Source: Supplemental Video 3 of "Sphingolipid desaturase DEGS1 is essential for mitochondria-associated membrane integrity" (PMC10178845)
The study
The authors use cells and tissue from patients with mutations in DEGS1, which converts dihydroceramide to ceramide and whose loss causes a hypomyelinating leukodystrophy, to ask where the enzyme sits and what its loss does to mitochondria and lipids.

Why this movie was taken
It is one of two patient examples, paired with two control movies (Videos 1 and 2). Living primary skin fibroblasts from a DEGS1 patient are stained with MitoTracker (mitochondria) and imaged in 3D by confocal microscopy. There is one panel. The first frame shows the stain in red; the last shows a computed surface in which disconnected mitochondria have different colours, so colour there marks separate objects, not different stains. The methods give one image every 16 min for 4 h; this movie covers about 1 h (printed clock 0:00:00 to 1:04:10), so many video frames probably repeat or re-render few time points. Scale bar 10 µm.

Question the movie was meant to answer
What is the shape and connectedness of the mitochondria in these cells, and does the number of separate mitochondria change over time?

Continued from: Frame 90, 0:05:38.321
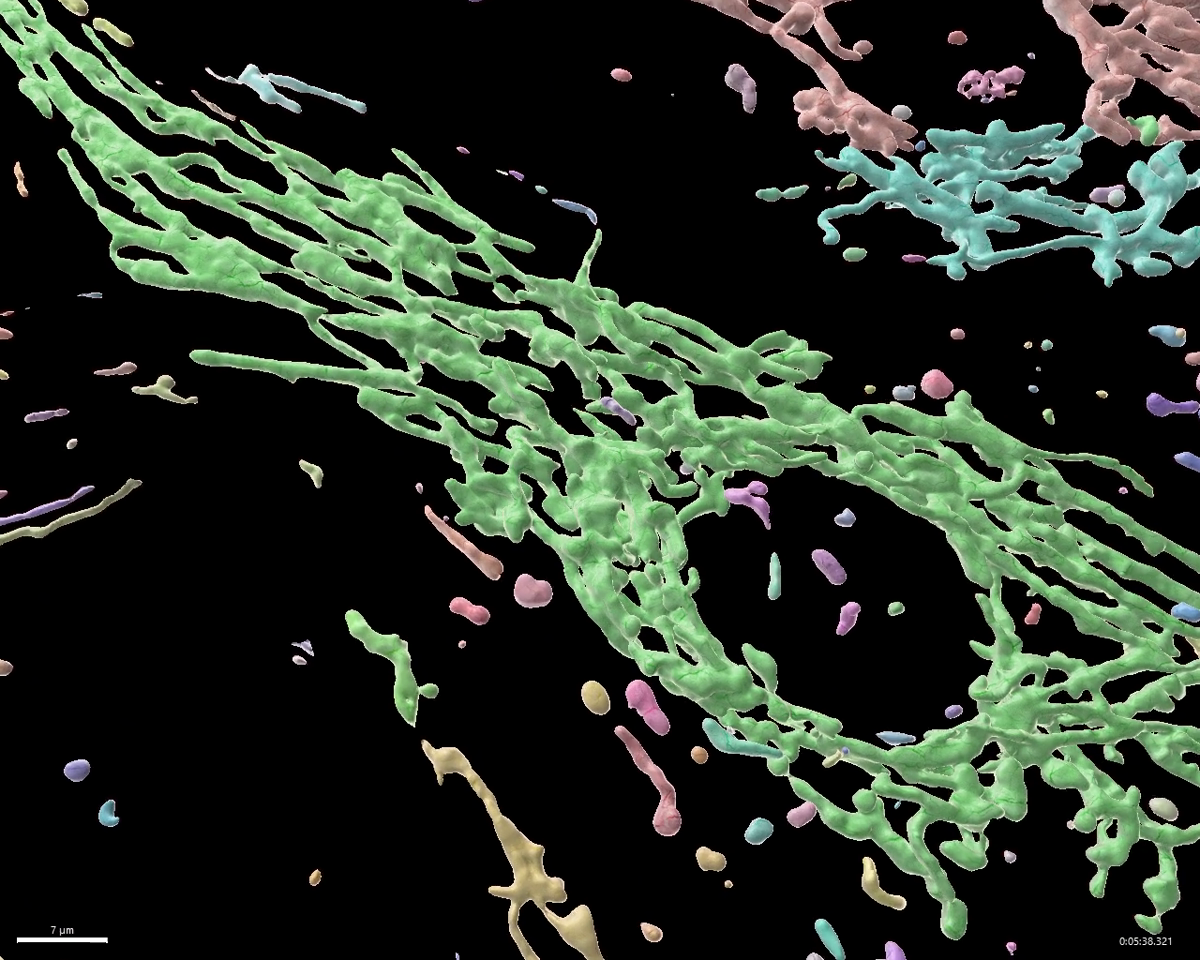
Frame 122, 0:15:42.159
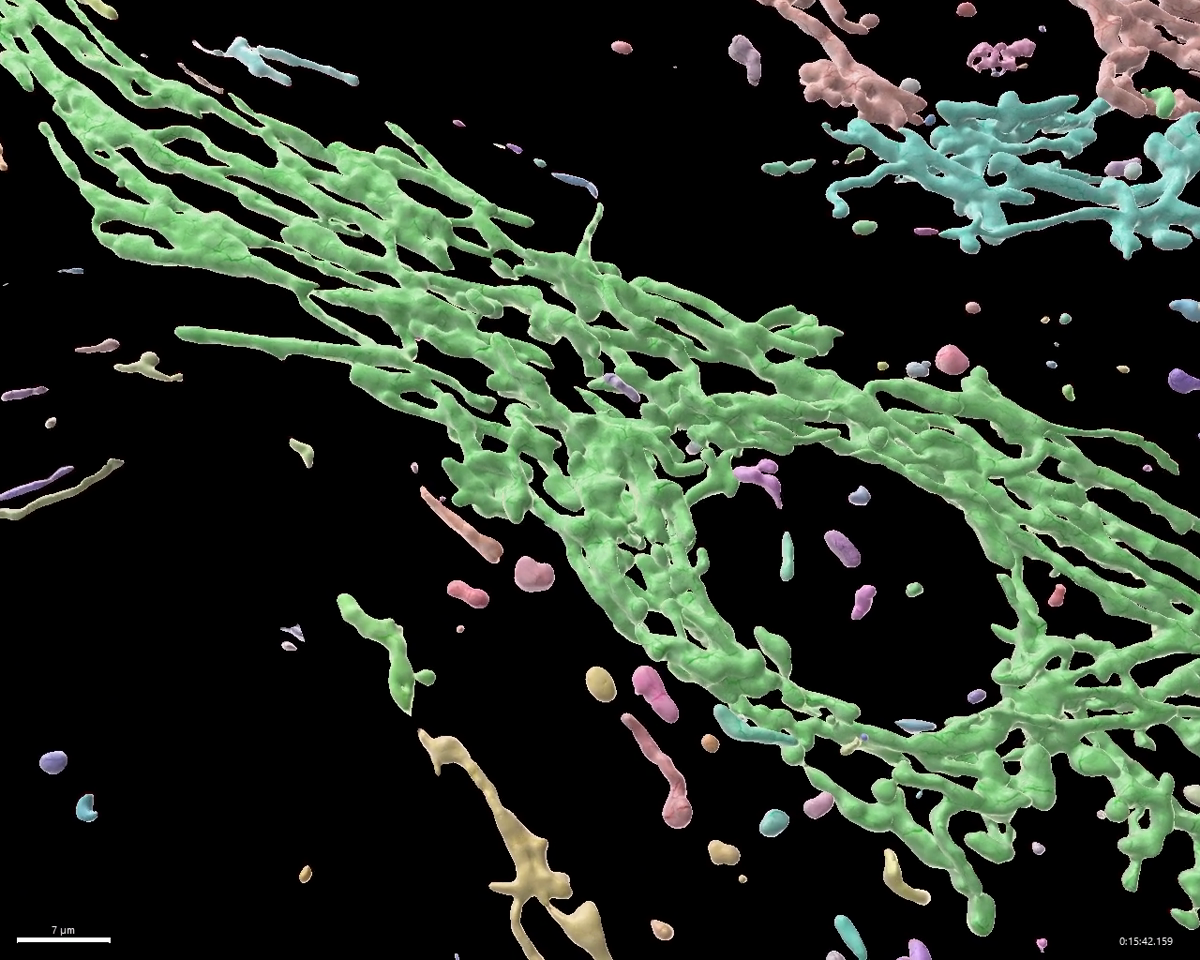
The mitochondria show no fusion, fission or transport by 15 min 42 s; the same surface is only slightly enlarged. Even the short, unattached pieces lying over the lower cell's nucleus keep their shapes, angles and spacing. Small free mitochondria would be expected to jiggle or drift over ten minutes, so identical positions fit the first volume still being displayed better than a network held still. This strengthens the earlier reading, and the clock is now just short of the expected 16 min sample. The unchanged count therefore says nothing yet about turnover in this patient's cells.

One more place is worth following. Beside the lower cell, a detached tubule about 9 µm long points almost end to end at a longer, branched one, leaving a gap of only 1–2 µm. They could be products of an earlier division, two mitochondria sharing a microtubule track, or one tubule with a dim stretch. If they join in the next volume, fusion would be plausible, but the raw stain would have to confirm it.

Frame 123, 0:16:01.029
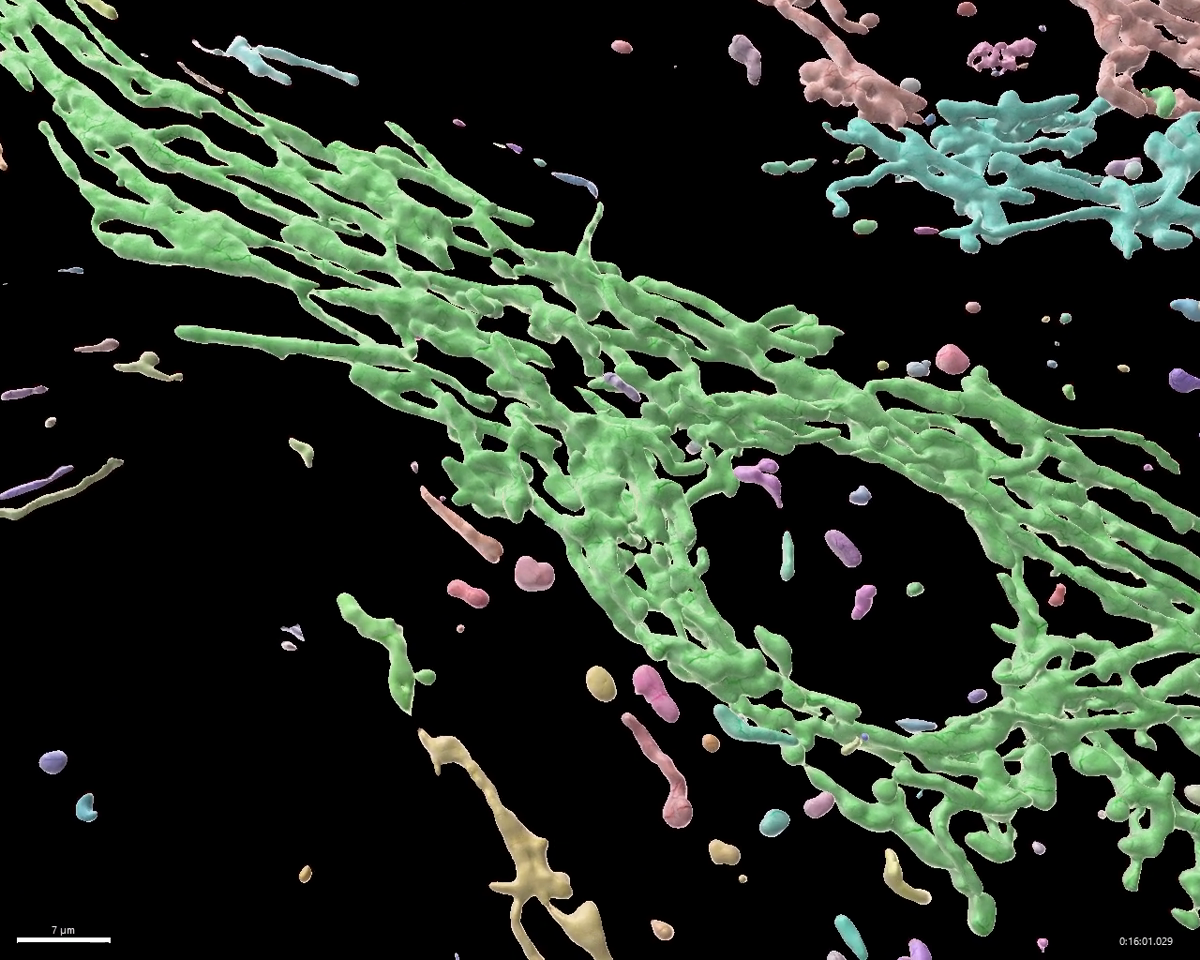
The mitochondria show no fusion, fission or transport in these 19 seconds. The detached tubule beside the lower cell still stops 1–2 µm short of its branched neighbour, and the rods over the nucleus keep their exact angles and spacing. The clock has just passed 16 min, but this need not contradict the earlier reading: if the final time, 1:04:10, marks four equal intervals, each lasts about 16 min 2 s, so the second volume would be due a second or two from now. The count therefore still describes only the starting state of this patient's cells.

Some separate pieces beside the lower cell are rounded and about 2–3 µm across, clearly wider than the slender tubules nearby. They could be swollen mitochondria, clumps of short ones or blurred signal thickened by the surface. Fission alone would shorten a tubule without widening it, so they should not be taken as simple fission products.

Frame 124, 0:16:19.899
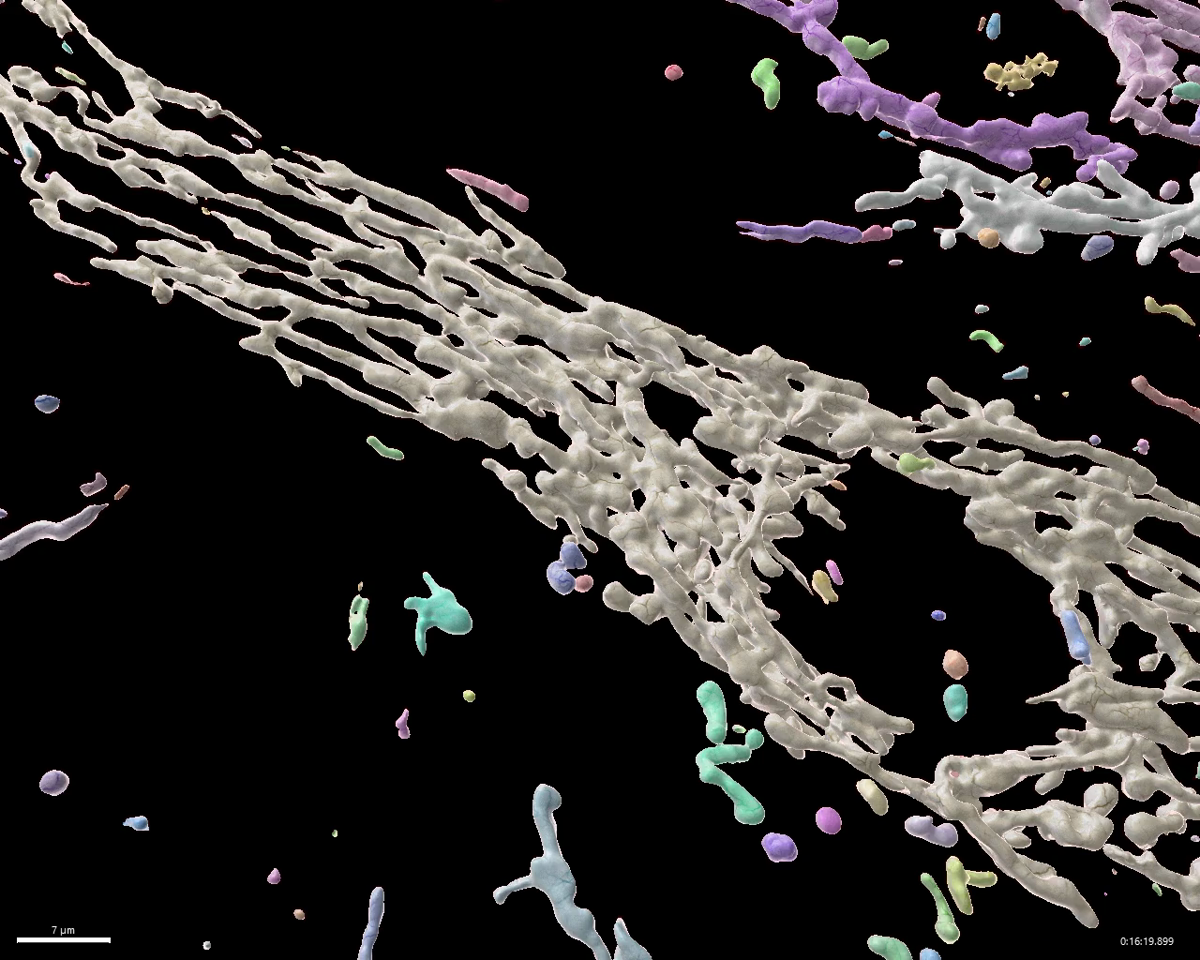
The patient's mitochondria have remodelled, most likely over about 16 minutes rather than these 19 seconds, because the expected second volume has replaced the first. The lower cell's mitochondria have shifted by about 4 µm but the upper cell's by only about 2 µm, so cell movement probably adds to any stage drift; the new pattern of branches and fragments goes beyond those shifts. Microtubule motors are probably sliding and bending tubules, while fusion and fission exchange some connections.

The lower cell's dense network still forms one object around the nucleus, so any cutting has not broken it up. Beneath it, an oval piece and a bulb-ended rod, previously separate, probably correspond to two now joined by a narrow neck, through fusion or mere contact. In the upper cell the connections change both ways. The break beneath the nucleus has closed: the strand along the lower nuclear margin, formerly scored with the smaller network, now continues from the main network's limb, by fusion or by a dim stretch becoming detectable. Yet that limb and the one on the other side of the nucleus, formerly one object, are now separate, suggesting fission or a lost thin bridge out of view. The detached tubule beside the lower cell has not visibly joined its branched neighbour, and the small pieces over the nucleus cannot be matched individually.

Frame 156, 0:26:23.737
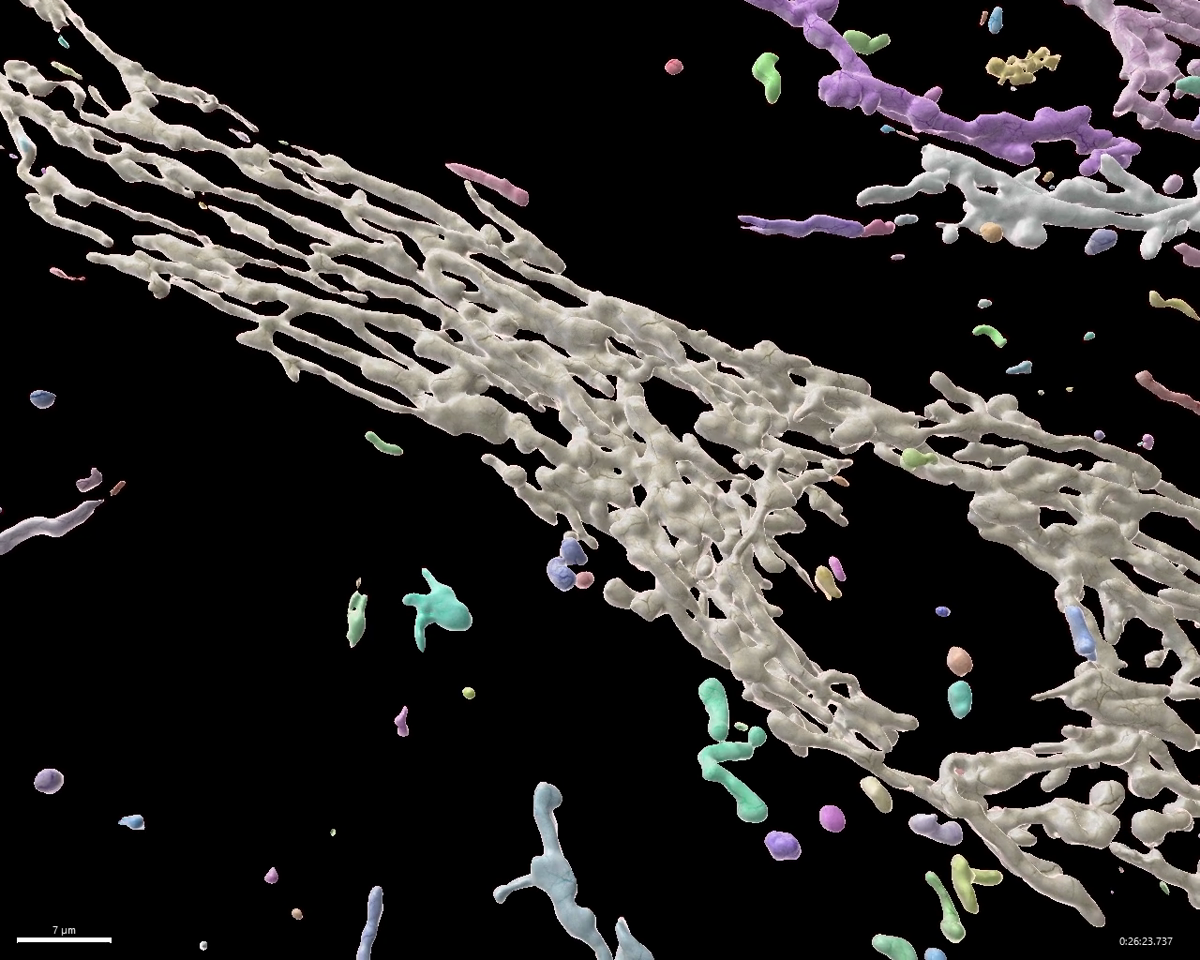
The mitochondria show no fusion, fission or transport over these ten minutes. Even the small free pieces over the lower cell's nucleus and between the two cells keep their shapes and neighbours, and the slight shifts fit the slow turning of the view. As in the first interval, this probably means that the volume from about 16 min is still being shown, with the next due near 32 min. The remodelling seen at 16 min therefore remains one net comparison, with no information on its pace.

This volume does show that the count can err in both directions. Facing the lower cell, a slender tubule about 9 µm long lies end to end with two pieces of 1–2 µm, the nearer seeming to touch it, yet all three are scored separately. They could be recent fission products, mitochondria queued along one microtubule, or a single tubule split by the surface calculation. Their separation or merging in the next volume would help, if checked against the raw stain.

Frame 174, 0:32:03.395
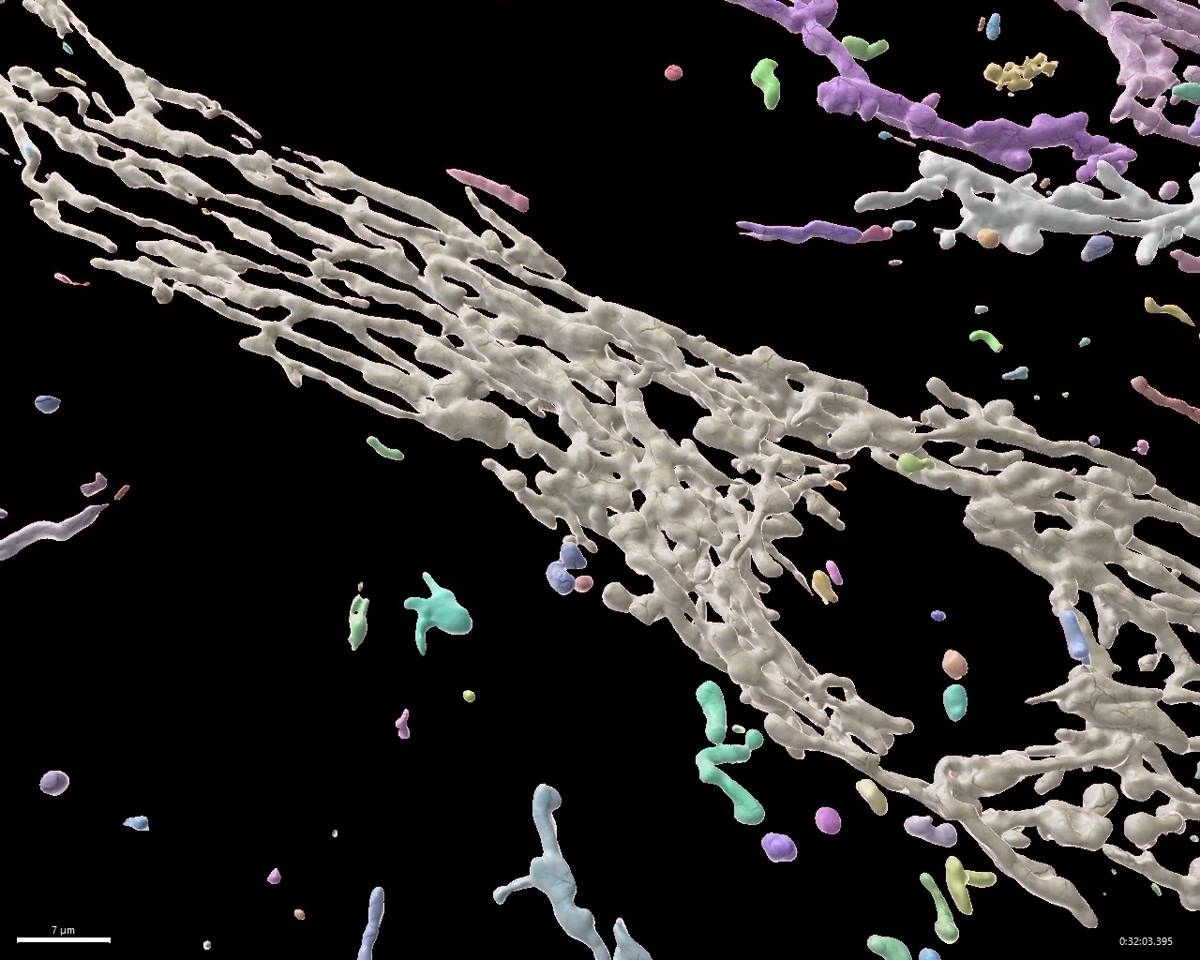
The mitochondria show no fusion, fission or transport by 32 min 3 s. The slender tubule and its two small companions keep their order and contacts, and the free pieces over the lower cell's nucleus keep their spacing apart from the slow turning of the view. With intervals of about 16 min 2 s, the third volume is due within a second or two, so this patient's cells still offer one net comparison.

The lower cell's network does differ by region. Away from the nucleus its tubules run nearly parallel with dark gaps and few cross-links, whereas beside the nucleus they crowd into a mesh. In other fibroblasts, microtubules converge near the nucleus and gather mitochondria there, and the thicker cytoplasm stacks them in depth, so some of this mesh may be merged neighbours rather than fused tubules. A cut or new bridge among the parallel tubules should be easier to trust in the next volume.

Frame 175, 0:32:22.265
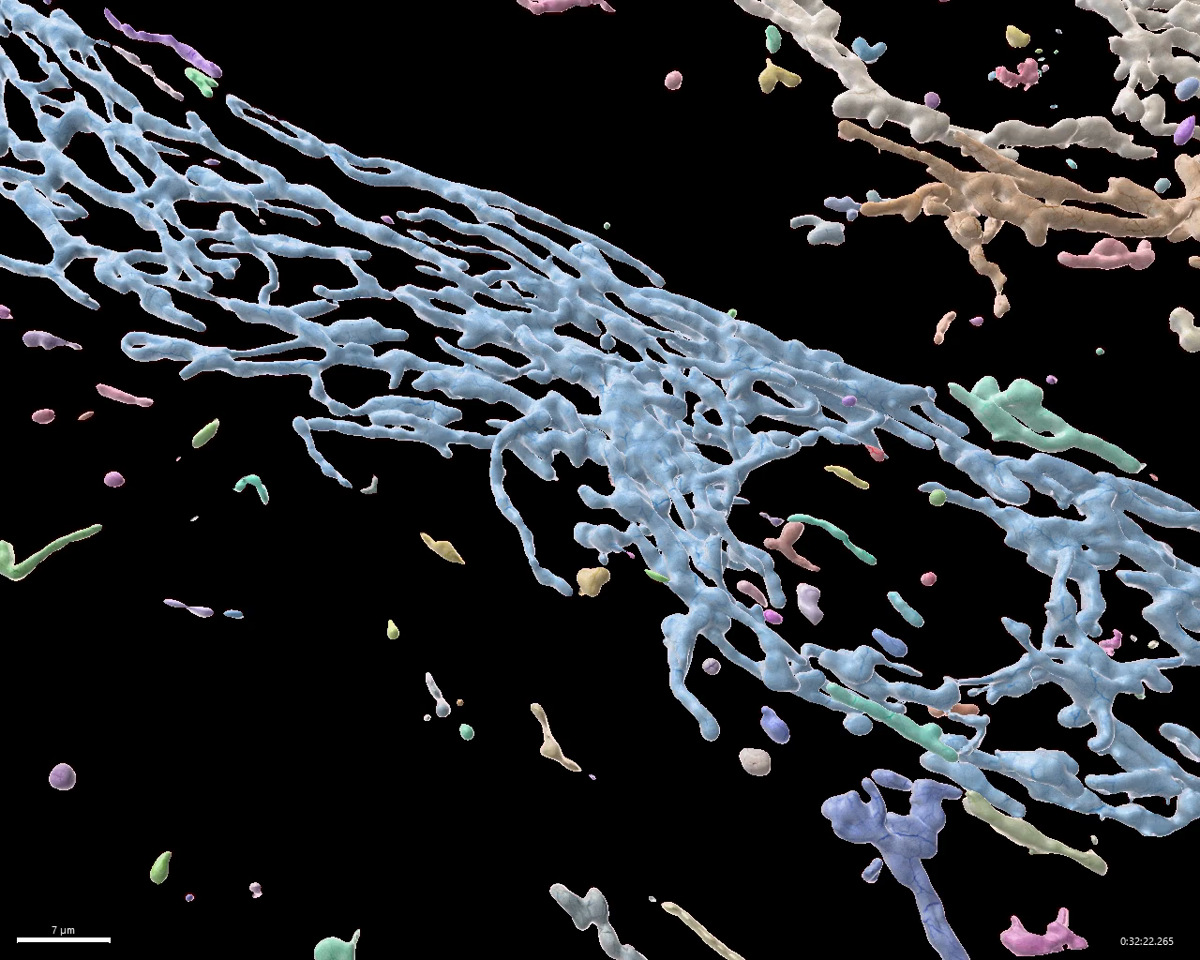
The patient's mitochondria have remodelled again, and the third volume has appeared on schedule, so these differences probably built up over about 16 minutes. In the upper cell, the two limbs scored separately in the last volume are one object again, including the strand along the lower margin of the nucleus. Fission followed by refusion would explain this, but so would a thin bridge crossing the detection threshold, which weakens the earlier case for fission there. The smaller branched network beneath stays separate. The lower cell still keeps most of its mitochondria in one object, but away from the nucleus its nearly parallel tubules now bend, branch and cross-link more, probably through motor-driven sliding with fusion, though some new links may be merged contacts.

Losses of connection appear too. On the edge facing the upper cell, a branch about 14 µm long that was part of the network is now separate while keeping a similar place and form, making it a good fission candidate unless a thin bridge dropped below threshold. Beneath the cell, the free bulb-ended rod is gone and a similar limb hangs from the network nearby; fusion is possible, but the margin has shifted several micrometres.

More short pieces lie over the nucleus, by fission, arrival or better detection. Together, this suggests exchange in both directions, not wholesale fragmentation.

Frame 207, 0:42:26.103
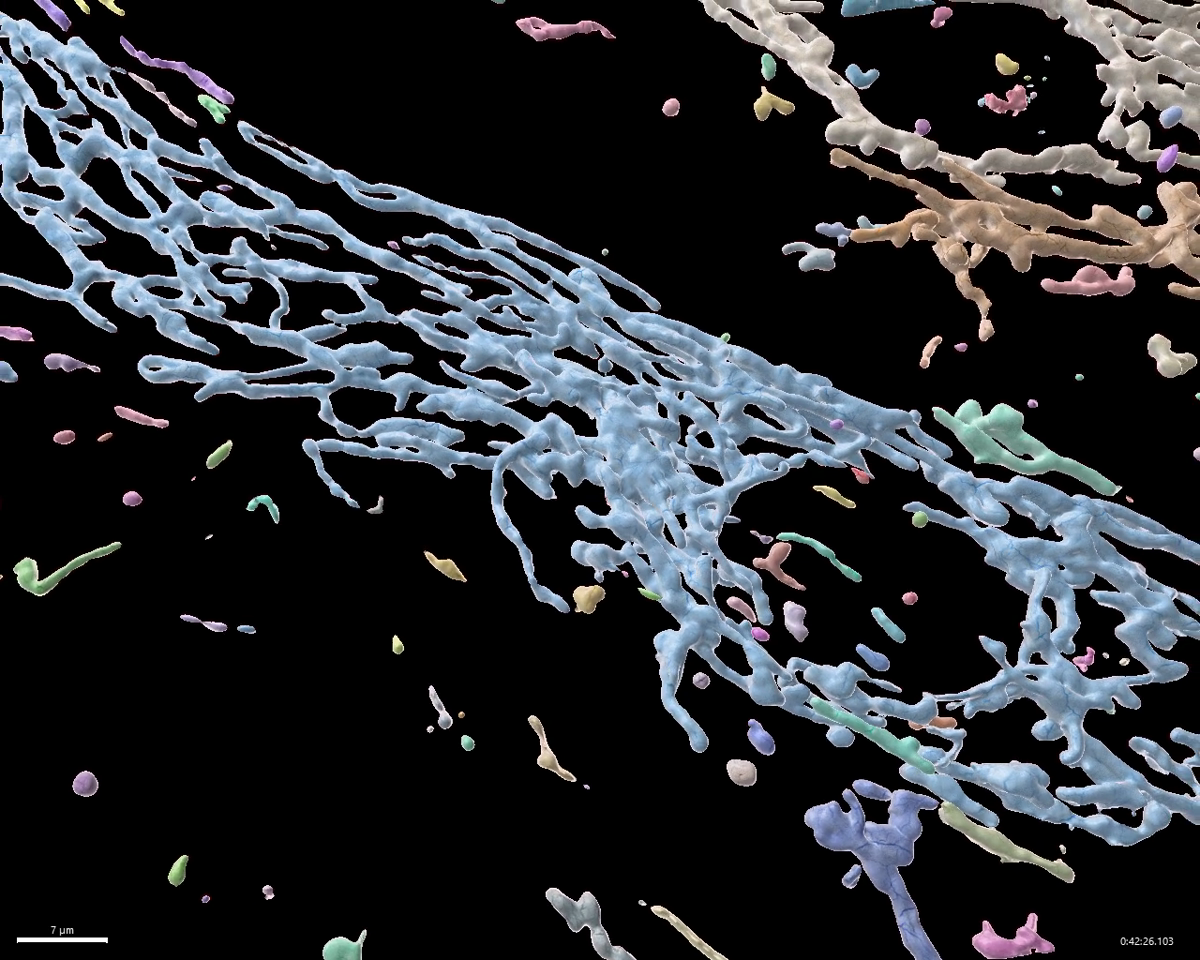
The mitochondria show no fusion, fission or transport over these ten minutes. The free pieces over the lower cell's nucleus keep their shapes and order, and the gradual shifts fit the turning view, so the volume from about 32 min is probably still displayed, with the next due near 48 min. The exchange of connections inferred then remains a net result, with no information on its pace.

A separate, unbranched mitochondrion about 8–9 µm long lies along the lower margin of the nucleus, directly over tubules of the main network, yet is not scored as part of it. Separate pieces are therefore not all short fragments, and close packing does not always mean continuity. It may run at another depth, perhaps along a parallel microtubule, or touch the network without its membranes fusing: that requires mitofusins to join the outer membranes and OPA1 the inner ones. If it merges next, the raw stain must distinguish fusion from closer contact.

